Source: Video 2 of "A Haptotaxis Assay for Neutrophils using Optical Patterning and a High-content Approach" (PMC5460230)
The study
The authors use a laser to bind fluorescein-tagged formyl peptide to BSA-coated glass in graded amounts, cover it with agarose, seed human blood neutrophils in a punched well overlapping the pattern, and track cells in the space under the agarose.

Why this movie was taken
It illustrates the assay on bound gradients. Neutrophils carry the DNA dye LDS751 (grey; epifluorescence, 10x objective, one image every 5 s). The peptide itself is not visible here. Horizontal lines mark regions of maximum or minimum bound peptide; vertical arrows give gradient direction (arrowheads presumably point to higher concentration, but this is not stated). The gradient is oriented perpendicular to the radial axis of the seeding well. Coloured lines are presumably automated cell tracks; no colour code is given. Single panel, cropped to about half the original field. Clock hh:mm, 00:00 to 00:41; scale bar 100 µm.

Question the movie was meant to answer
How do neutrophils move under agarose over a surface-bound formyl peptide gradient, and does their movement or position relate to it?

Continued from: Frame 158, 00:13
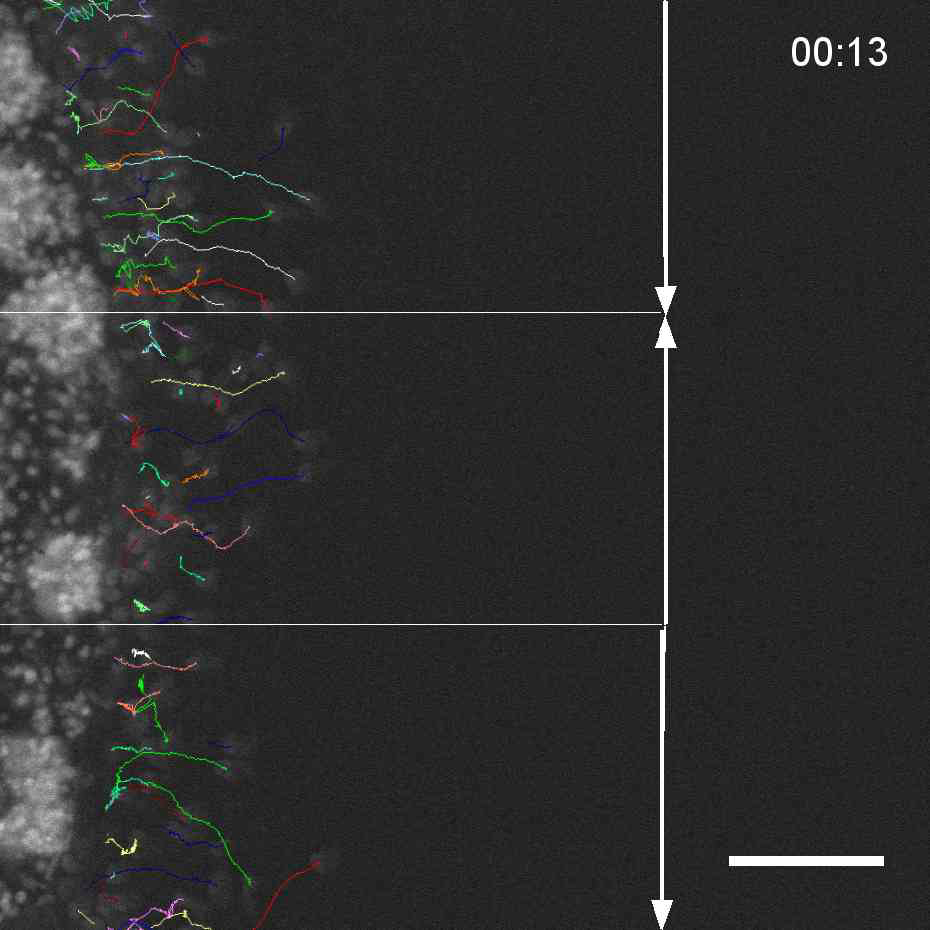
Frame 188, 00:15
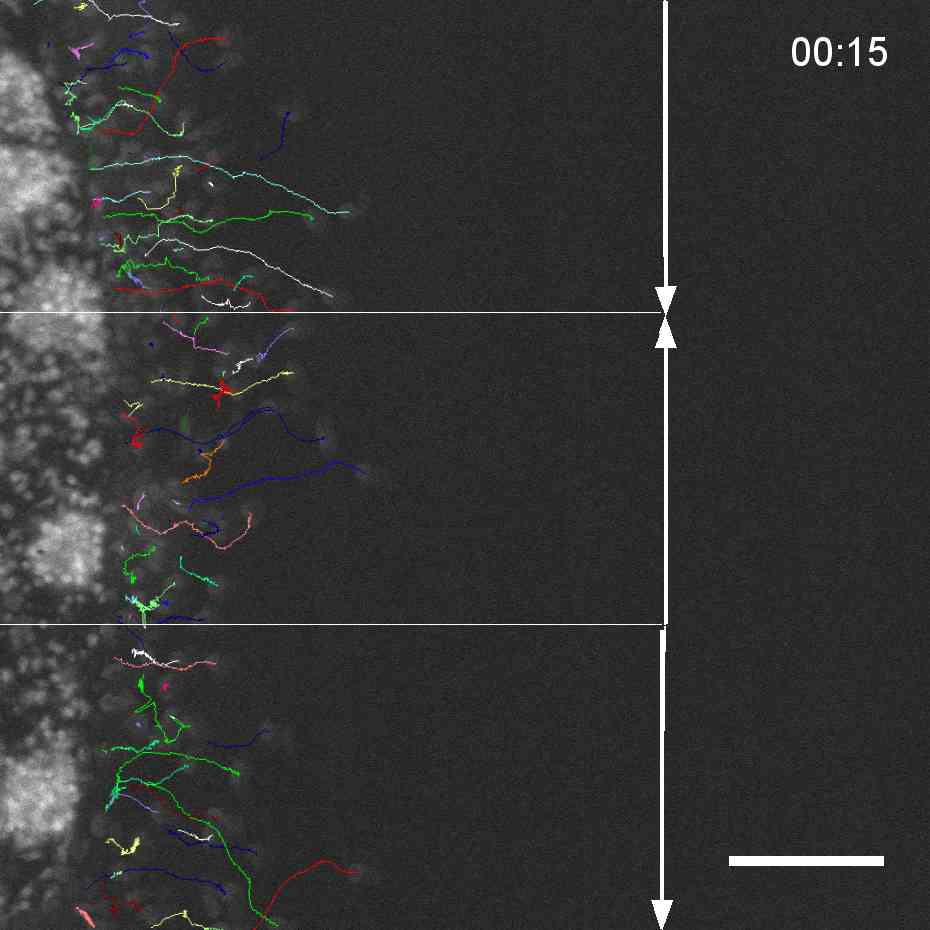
The leading neutrophils keep crawling, and several change heading. The clearest turn is in the fast cell below the minimum that had moved against the arrow: it now curves over and runs outward, slightly up-gradient, while its neighbour gains about 30 µm along the arrow. Above the maximum, three leaders each add about 26 µm, but only one still slants strongly toward the line. Another cell reaches the maximum and appears to run along it, which could reflect retention at the peptide peak, although an earlier cell crossed it.

Between the lines, one cell runs about 40 µm, bending toward the maximum and then back, and the previous lead cell stops descending. Other cells turn up-gradient, but one below the maximum travels nearly 30 µm away. Weak sensing layered on persistent polarity, with repeated repositioning of the front, would fit this, but so would random turning.

Inside the well, the merged mass below the minimum rounds into a tighter cluster, probably through continued cell-cell adhesion, while the middle one remains loose.

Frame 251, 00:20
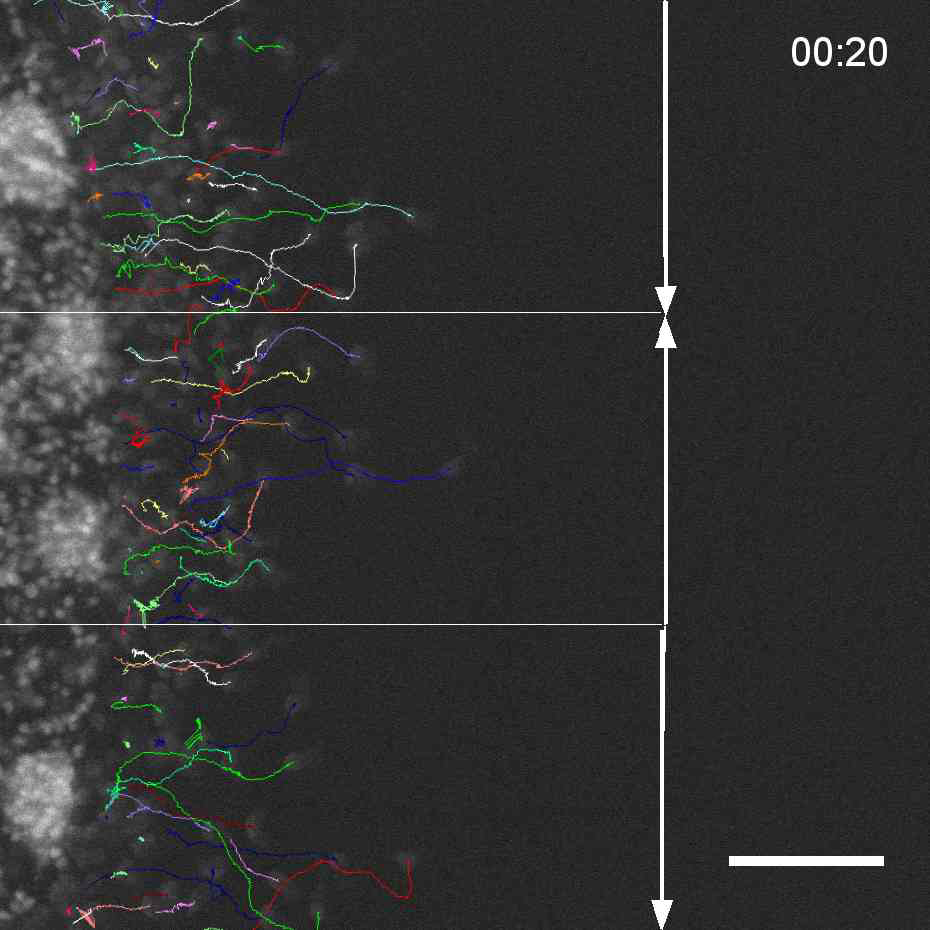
Several neutrophils that approached the presumed maximum have now turned away, so little holds them at the peptide peak. The cell I described running along the line leaves it by nearly 20 µm, weakening the retention reading. Above the line, the strongly slanting leader comes within about 10 µm, then turns sharply and retreats some 35 µm. Just below, another cell arcs up to the line and back down. Receptor desensitisation at high peptide could favour such exits, but so could random repolarisation, crowding signals or arrowheads meaning the reverse.

Elsewhere, the lead cell between the lines crawls nearly 60 µm outward, dipping toward the minimum before recovering. Below the minimum, three leading cells bend against the arrow, undercutting the up-gradient bias I suggested outside the middle band.

In the well, two clusters above the maximum fuse into one. The cluster centred on the maximum slides about 20 µm off it, down the presumed gradient, while shrinking slightly, so the peptide peak does not anchor the aggregate either. The one near the minimum also loosens at its edges. Aggregates thus appear dynamic, probably sustained by reversible adhesion.

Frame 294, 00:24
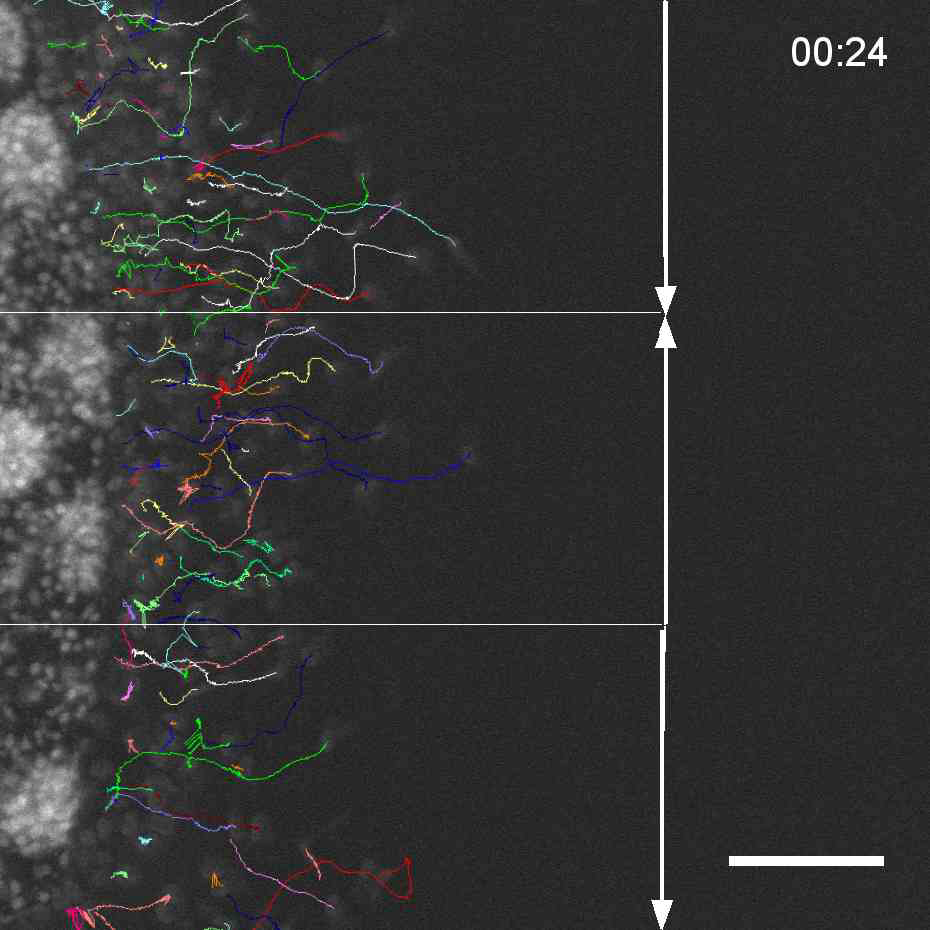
The leading neutrophils keep crawling with frequent turns, and their steering still does not mirror the pattern. In about four minutes, the lead cell between the lines advances only about 17 µm, curving toward the presumed maximum. Below the minimum, two leaders gain about 25-35 µm in the same sideways direction, against their arrow, though another runs about 40 µm along it. A shared drift across opposing gradients favours persistent polarity or a common cue over haptotaxis.

Above the maximum, the front cell slants about 30 µm toward the line while two others, already farther from that line, climb away. The cell that retreated sharply now runs about 40 µm outward, so avoidance was brief; front repolarisation fits better than sustained repulsion. Another travels alongside the maximum without crossing it, too little to show retention.

In the well, a compact cluster emerges at the deeper visible edge, midway between the lines, and grows in view. Whole-cluster movement toward the margin or local recruitment could explain this, again away from the presumed peptide peak.

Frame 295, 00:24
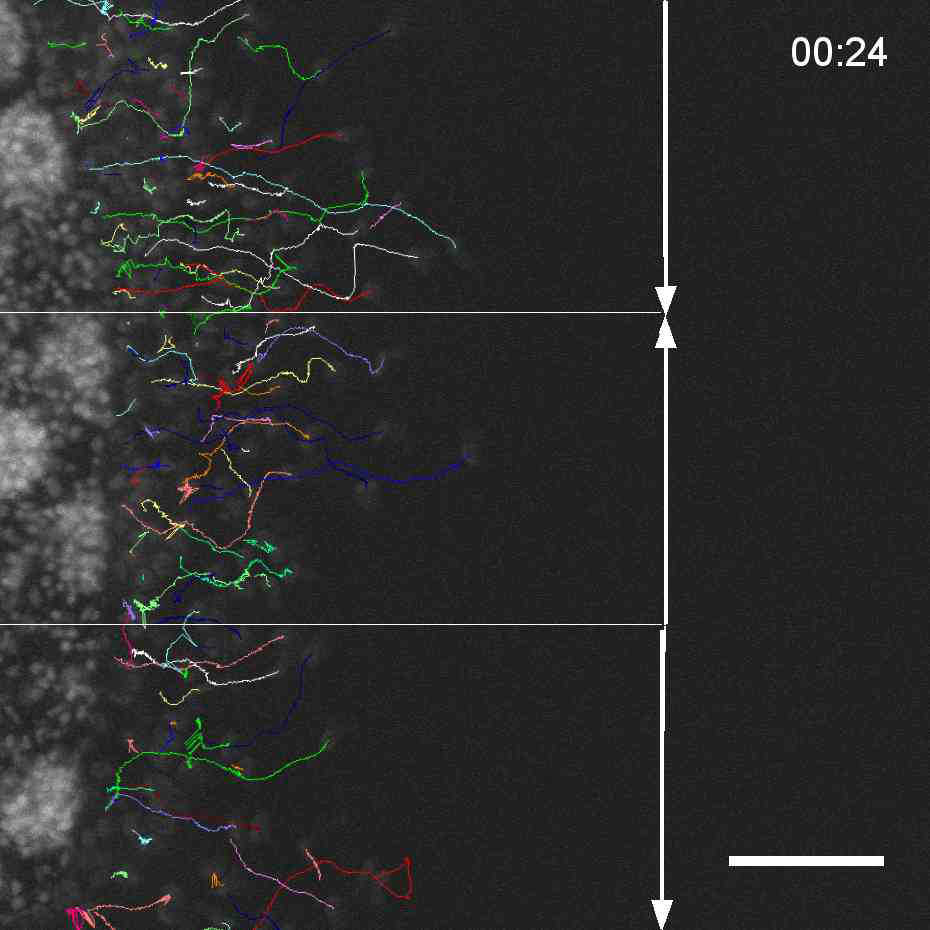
The neutrophils have barely moved in what is probably only a few seconds. The leading cells above the presumed maximum, and the fast one below the minimum, advance no more than about 1-3 µm along their existing headings. That is what steady crawling would give in so short a time, so their polarity probably persists. The lead cell between the lines shows no clear advance, but this is too brief to distinguish a pause from its recent slow progress. No cell makes a new turn toward or away from the maximum, so the evidence on haptotaxis is unchanged.

In the well, the clusters, including the recently emerged one midway between the lines, keep their positions and approximate sizes. The whole field dims by about a tenth without losing sharpness, which is an illumination flicker rather than cells dispersing or aggregating. Cluster growth or fusion, as seen earlier, evidently takes minutes rather than seconds.

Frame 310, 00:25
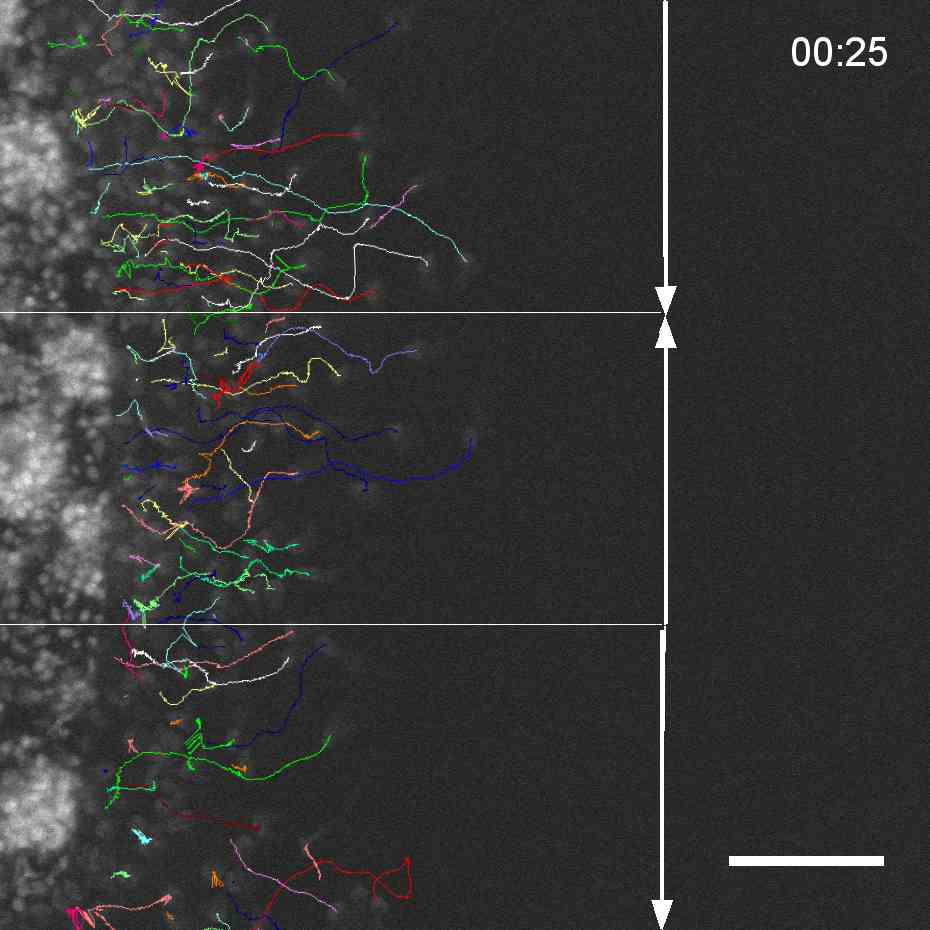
The leading neutrophils keep crawling, and those between the lines now lean toward the presumed maximum. In a little over a minute, the lead cell there turns almost directly up the gradient and gains about 12 µm, so its lack of advance in the last note was only brief. Nearer the maximum, another comes out of a dip away from the line and runs about 23 µm, mostly outward.

Other bands argue against a general haptotactic response. Above the maximum, two leaders slant 8-11 µm toward the line, but two neighbours climb 11-16 µm away from it. Below the minimum, three leaders gain roughly 7-12 µm against their arrow. Neighbours on the same gradient choosing opposite headings fits persistent polarity with occasional front repositioning, though a weak cue could be hidden in this scatter.

In the well, most clusters hold their places, but the recently emerged one midway between the lines is still advancing from the deeper edge. Its visible area grows by more than half in just over a minute as its centre shifts toward the smaller cluster beside it, narrowing the gap between their centres from nearly 60 to about 40 µm. Movement of the whole aggregate into view, recruitment of new cells, or both could produce this.

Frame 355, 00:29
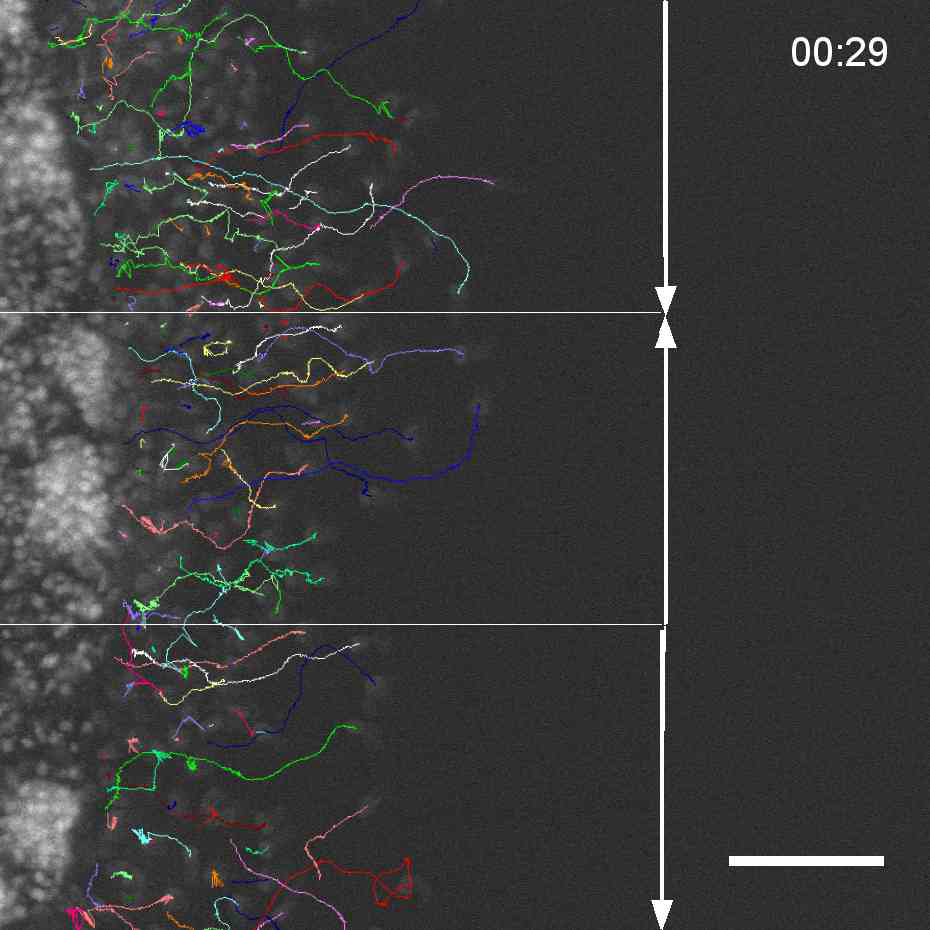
Two neutrophil clusters in the well fuse within about a minute or two, then round into one compact mass between the gradient lines. The deeper one shifts toward the margin as it meets its neighbour, so whole-cluster movement probably contributed to its earlier growth. Integrin adhesion with relayed attractants such as LTB4 could pull them together, though neither is visible. The site lies away from the presumed peptide maximum, so bound peptide again does not set cluster position.

Under the agarose, the lead cell between the lines climbs about 20 µm almost straight up the presumed gradient, its most sustained sideways run yet. Above the maximum, one leader curls toward the line and slightly back toward the well, but a cell nearer the line climbs about 25 µm away. Another, previously climbing away, levels out and runs about 50 µm outward. Below the minimum, one leader reverses to follow its arrow while another runs nearly 50 µm outward and against it, and a third keeps looping in place. Individual up-gradient runs therefore still sit within mixed, persistent wandering.

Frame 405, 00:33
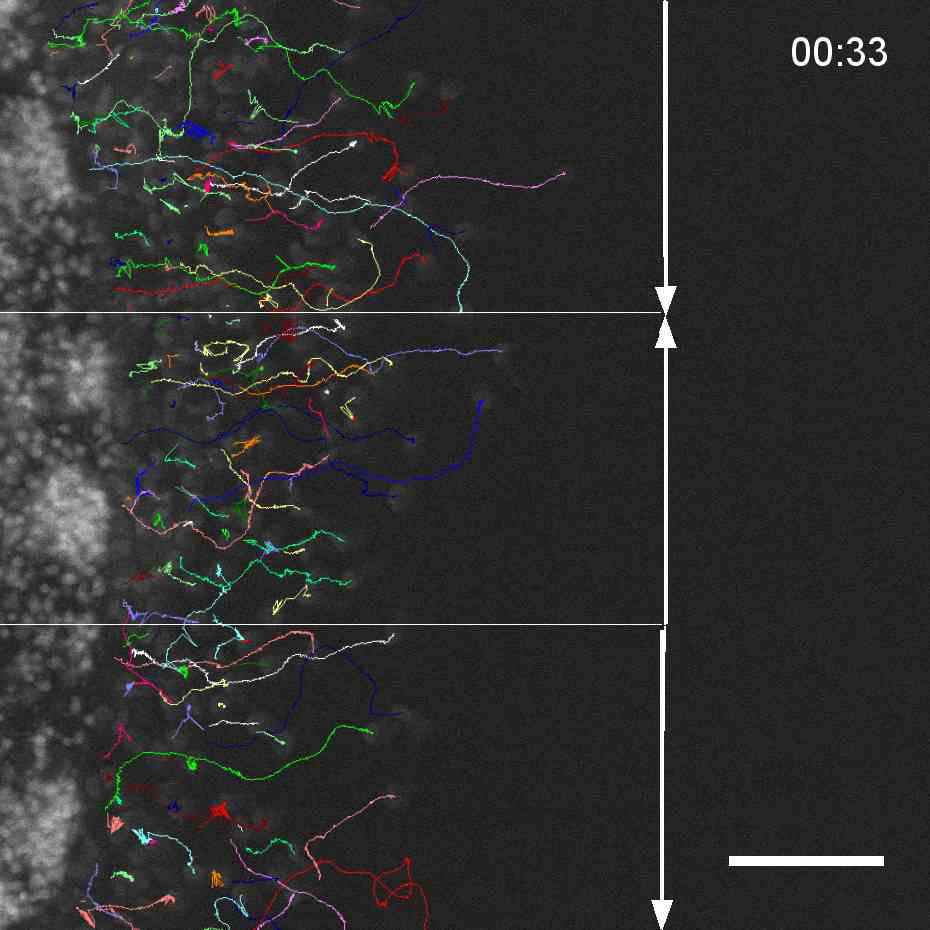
The neutrophils keep invading, but the up-gradient runs are not sustained. The lead cell between the lines, which had just climbed toward the presumed maximum, adds only about 3 µm in four minutes, while a neighbour nearer the line gains about 25 µm almost parallel to it. Lost polarity or firmer integrin adhesion could explain the stall, but the nuclear dye cannot distinguish them.

Above the maximum, the curled leader reaches the line within the first few minutes and its track stops there. This could be a pause at the peptide peak or a lost track. Another cell leaving the line arcs roughly 35 µm away and bends back toward the well, and the farthest leader runs about 45 µm outward. Below the minimum, two cells follow their arrow, one escaping its loop and the other then turning outward, while a third drifts against it. Persistent wandering still explains this better than haptotaxis.

In the well, the fused cluster contracts by about a tenth while its core stays as bright, and it slides some 10 µm toward the minimum. The lowest cluster spreads and its edges soften. Focus is as sharp as before, so these are probably real changes: tightening in one aggregate and loosening in another, consistent with reversible adhesion.

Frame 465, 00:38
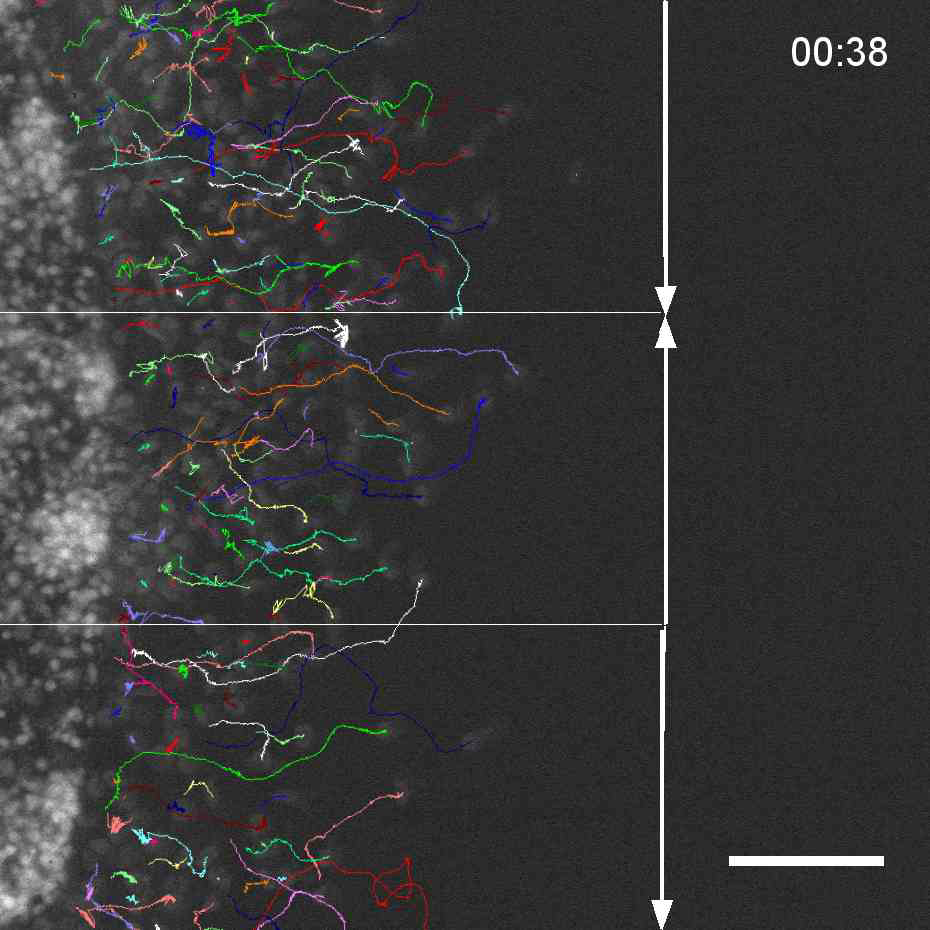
The neutrophils still move by persistent crawling with turns rather than by tracking the peptide, and one cell shows this well. A leader below the presumed minimum climbs against its arrow, crosses the line and carries on into the middle band, about 30 µm in some three minutes, then slows sharply. Holding one heading while the gradient reverses beneath it fits self-sustained polarity; in neutrophil-like cells, a strongly polarised rear is refractory to new receptor inputs (PMC8595366).

Between the lines, two cells move down the presumed gradient, one about 50 µm and the other about 20 µm, while the earlier lead cell stays stalled. Above the maximum, one leader runs roughly 50 µm outward and away. Below the minimum, another gains about 50 µm, slanting along its arrow. Such runs are now the exception: more than half of the tracked cells move less than about 3 µm/min, against about a fifth in the first ten minutes.

The curled leader still jitters at the maximum, making a real pause likelier than a lost track, but one cell cannot show retention. The farthest leader has also paused, well away from the line, and its track disappears while a faint nucleus remains.

In the well, the fused cluster stays compact and drifts another 10 µm or so toward the minimum, while the lowest cluster grows by about a third, so position on the peptide pattern still does not predict which aggregate gains cells.

